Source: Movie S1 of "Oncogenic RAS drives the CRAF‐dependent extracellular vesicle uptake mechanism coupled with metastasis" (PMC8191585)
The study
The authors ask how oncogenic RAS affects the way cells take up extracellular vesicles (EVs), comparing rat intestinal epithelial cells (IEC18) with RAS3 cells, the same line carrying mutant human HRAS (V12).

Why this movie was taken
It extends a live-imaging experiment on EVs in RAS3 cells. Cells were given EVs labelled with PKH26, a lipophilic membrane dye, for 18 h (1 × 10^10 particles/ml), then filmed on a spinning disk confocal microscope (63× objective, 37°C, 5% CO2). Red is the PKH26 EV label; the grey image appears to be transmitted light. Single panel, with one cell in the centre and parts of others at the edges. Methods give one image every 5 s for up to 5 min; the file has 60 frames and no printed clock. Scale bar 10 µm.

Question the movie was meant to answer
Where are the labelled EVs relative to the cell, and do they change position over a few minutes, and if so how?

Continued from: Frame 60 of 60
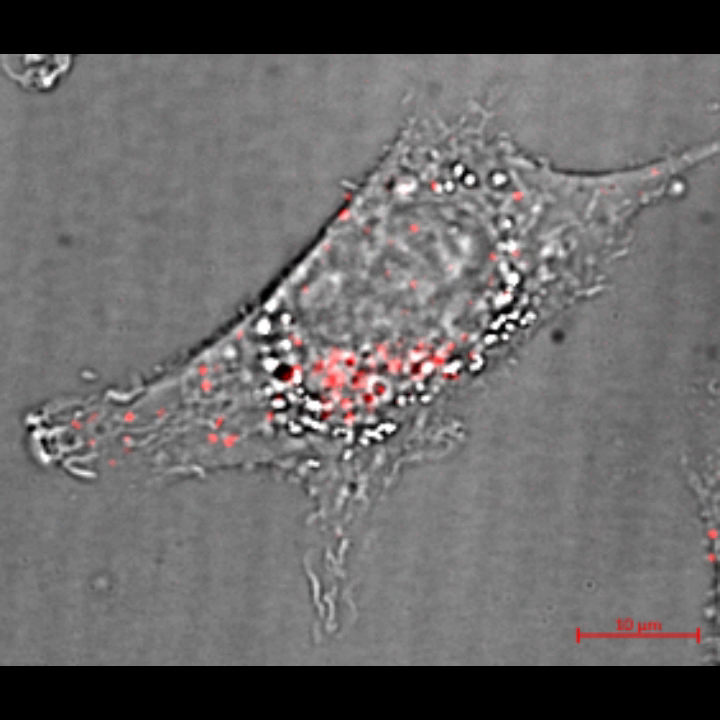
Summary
This RAS3 cell keeps a store of PKH26-labelled cargo beside its nucleus while other labelled carriers travel through its processes. Times assume 5 s per frame. From 0 to 295 s the store reshuffles internally but keeps its place and nearly constant total signal, whereas peripheral puncta pause, run for micrometres at about 0.2–0.6 µm/s and reverse. One carrier in the thin process runs out by 10 s, then its brighter part returns by 30 s. Around 95 s another leaves that process for the nuclear region, and by 225 s others travel outward from the granules. Such traffic suits endosomes pulled by dynein and kinesin, though no motor or microtubule was labelled; in other cells dynein drives most long inward runs of early endosomes [PMC3167862].

An unlabelled vacuole, round by 30 s behind the ruffled tip, moves about 13 µm inward at roughly 0.06 µm/s. At about 235 s it meets a dark, PKH26-marked organelle at the edge of the pool, and by 280 s a single round dark body with label on one side lies there until the end. The vacuole is probably a macropinosome. The meeting could be docking, fusion or overlap. Contacts between small carriers at 225–255 s and 285–295 s end in separation.

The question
The movie answers partly. Most label lies beside the nucleus, with separate puncta over the nucleus, in the processes and at the cell margin (frames 1 and 60). Positions do change within minutes: the pool stays put, some puncta jiggle, and others make directed stop-and-go runs both ways (frames 3, 7, 12, 20, 39, 46 and 58). Label at the margin slides along the edge, with one spot apparently just outside in frame 58. No entry is proven; a faint spot just inside the edge in frame 55 is only a candidate. Single-plane transmitted light cannot settle inside from outside for puncta over the cell body, though long runs along processes favour internal carriers. PKH26 cannot prove that each spot is still an EV, since dye particles without EVs can also enter cells [PMC12087298].

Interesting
1. The vacuole passes one labelled carrier without visibly keeping its label (frames 25–34), yet reaches a labelled organelle and stays associated with it (frames 48–60). Newly drunk fluid may join the compartment that holds older EV cargo only near the nucleus. In pancreatic cancer cells with oncogenic K-Ras, exosomes are found together with a macropinocytosis tracer [PMC4453128]. Confidence is moderate for the path and the contact, low for fusion and for the vacuole's identity. Fluorescent dextran with Rab5, Rab7 and LAMP1 markers in Z-stacks, with and without EIPA, would test this.

2. Margin spots persist and slide along the edge for nearly 5 min (frames 1–60), sometimes independently. EVs may surf on the cortex or linger at sites of slow uptake. Confidence is moderate for the sliding, low for surface attachment. A membrane-impermeant quencher effective against the dye, or acid-quenched pH-sensitive EVs, plus actin inhibition, would test it.

3. Label partly rings dark cores in the pool early (frames 4–12) and again at the end (frame 60). Dye may mark organelle membranes, or puncta may cluster around them. Confidence is low, because focus also changes. Z-stacks with LAMP1 and EVs tagged on a protein would distinguish these.

